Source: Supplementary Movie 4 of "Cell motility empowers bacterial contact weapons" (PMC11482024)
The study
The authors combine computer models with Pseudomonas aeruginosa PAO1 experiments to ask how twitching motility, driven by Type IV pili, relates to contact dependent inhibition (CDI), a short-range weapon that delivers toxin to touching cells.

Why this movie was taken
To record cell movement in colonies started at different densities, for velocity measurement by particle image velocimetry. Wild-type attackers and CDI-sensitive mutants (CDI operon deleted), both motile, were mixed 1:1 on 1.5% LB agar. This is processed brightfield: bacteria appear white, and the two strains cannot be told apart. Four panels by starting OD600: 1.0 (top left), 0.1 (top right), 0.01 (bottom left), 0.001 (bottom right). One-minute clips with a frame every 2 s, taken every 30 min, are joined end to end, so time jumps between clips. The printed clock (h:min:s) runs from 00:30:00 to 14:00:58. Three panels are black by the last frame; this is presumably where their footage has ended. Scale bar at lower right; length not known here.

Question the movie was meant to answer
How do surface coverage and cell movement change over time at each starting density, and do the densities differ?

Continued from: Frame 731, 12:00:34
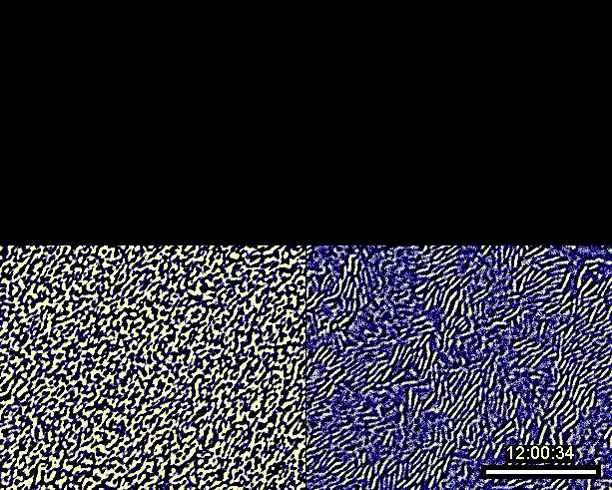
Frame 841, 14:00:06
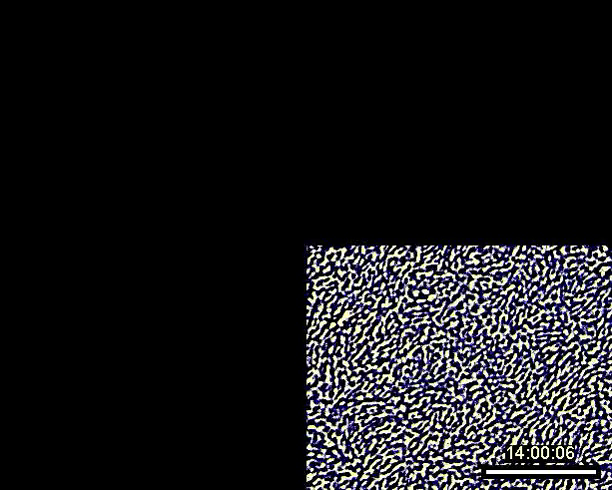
The OD 0.001 population has closed into a continuous layer and probably begun to thicken. By 12:30 small aligned patches of rods fill the fainter areas seen at 12:00, as expected if division and twitching packed cells into thin cover, and the pattern moves about a fifth as fast as it did then. By 13:00 broader, coarser outlines appear toward the outer edge and in patches on the opposite side, and by 13:30 they reach nearly everywhere. Dividing cells with no agar left probably tilt or climb over one another; the patchy start fits this, though uneven focus could mimic it. The coarse pattern still largely changes within each one-minute clip, so cells have slowed but not stopped.

Full closure comes about three and a half hours after OD 0.01. Tenfold dilution should cost about 3.3 doublings, so the single hour between OD 0.1 and 0.01 suggests that uneven lag and chance founder numbers also matter. Most cells now have neighbours in CDI range, but killing remains unseen. The OD 0.01 footage has ended.

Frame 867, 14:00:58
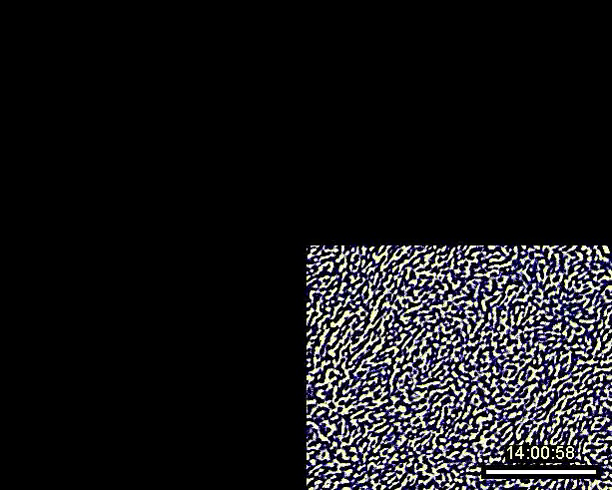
The OD 0.001 layer, with no bare agar visible, probably still has moving cells. Over 52 seconds, alignments change step by step: rods near the inner upper corner fall into a longer, more uniform slanted patch, while slanted rows toward the lower outer side persist as their detail changes. A small stack of parallel outlines near the outer edge holds for at least 20 seconds, so the pattern is not pure flicker. Growth is too slow for this, so twitching, with neighbours dragging one another, is likely, though focus shifts or vertical shuffling in a stacked layer could contribute. The pattern now moves at roughly a quarter of its 12:00 speed, so this layer has slowed but not stopped.

Across the movie, denser populations covered the agar earlier. Movement within clips is visible from the first minute at OD 1.0 and begins at about 06:30, 08:00 and 09:00 at OD 0.1, 0.01 and 0.001, each time in crowded groups and first inside compact rafts. It is fastest near closure, at about 03:00, 07:30, 09:00 and 12:00 in the same order, then falls. Starting density therefore mainly set how long lineages stayed apart before pili could mix them into CDI range. Killing was never visible.

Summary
Pseudomonas aeruginosa grows and, probably through Type IV pili, twitches; both processes bring separated lineages into contact, where attackers' CDI can act. At OD 1.0, many rods touch from the start and some already change neighbours in the first minute at 00:30; the layer is nearly closed by 03:30 and slows strongly by 06:00. Sparse founders stay put. At OD 0.1 they lengthen by 01:30, begin dividing by about 02:00 and build side-by-side rafts. Rafts there meet by 05:00, rods slide within them by 06:30 and freely by 07:00, and the layer closes by 08:00. At OD 0.01, rods start sliding inside rafts at 08:00, rafts loosen by 08:30 and close by 09:00. At OD 0.001, a compact group advances mainly by growth while its interior starts to rearrange from 09:00; it loosens fully by 11:00 and closes between 12:00 and 12:30. Each sparse population thus passes from still, compact growth to mobile crowding, and each layer slows after closing. Later coarse outlines may mean stacking, though defocus could mimic it. Neither strain identity nor killing is visible.

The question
The movie answers this well in outline. Coverage rises with time, and denser starts cover the agar earlier. At 05:00:58 only OD 1.0 is closed; at 09:00:02 OD 0.1 and 0.01 are closed while OD 0.001 still has mostly bare agar; at 14:00:58 that panel is covered too. Movement begins later in sparser populations: from the first clip at OD 1.0, then at about 06:30, 08:00 and 09:00. It rises to a peak near closure, at about 03:00, 07:30, 09:00 and 12:00, and falls afterwards, by roughly seven- to more than tenfold in the three densest panels and about fourfold at OD 0.001, which is still moving at the end. Peaks look faster at lower densities: most of the rod pattern is replaced in about four seconds at OD 0.01 and 0.001, but not at OD 1.0. These are movements of the whole pattern, not tracked cells, and late blurring could hide motion in a lower layer. Each density has one field, with few founders in the lowest two, so exact delays and ranks need replicates.

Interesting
First, movement appears in crowded groups, at different ages in different populations, starts inside compact rafts before they loosen, and then drops as the layer packs. Pili may need neighbours to grip or a wetter shared film; a model of twitching rods likewise finds collective motion only above a critical coverage [PMC7330051]. I am confident of the pattern, less of the cause; pilus-retraction mutants, varied agar wetness and pilus labelling in lone and grouped cells would test it.

Second, before twitching, daughters stay in compact rafts, so CDI contacts between strains are probably confined to seams. The rafts are clear; the consequence is inferred. The same study's companion fluorescence movie (Supplementary Movie 5) supports it: at OD 0.1 and above the strains end finely mixed, while at OD 0.001 large single-strain territories remain at 12:30, after closure. Late, brief motility therefore probably does not fully undo the separation set by few founders. Labelled strains with a death reporter could compare killing at seams before and after loosening.

Third, an isolated pair at OD 0.001 never grows and is engulfed, one OD 0.1 rod stays single for hours, and one OD 0.1 group starts growing late. Uneven lag, dormancy or damage could explain this, and could also distort the delays expected from tenfold dilution. Lack of growth is fairly certain, its cause not; viability dye, a growth reporter and many tracked founders would help.

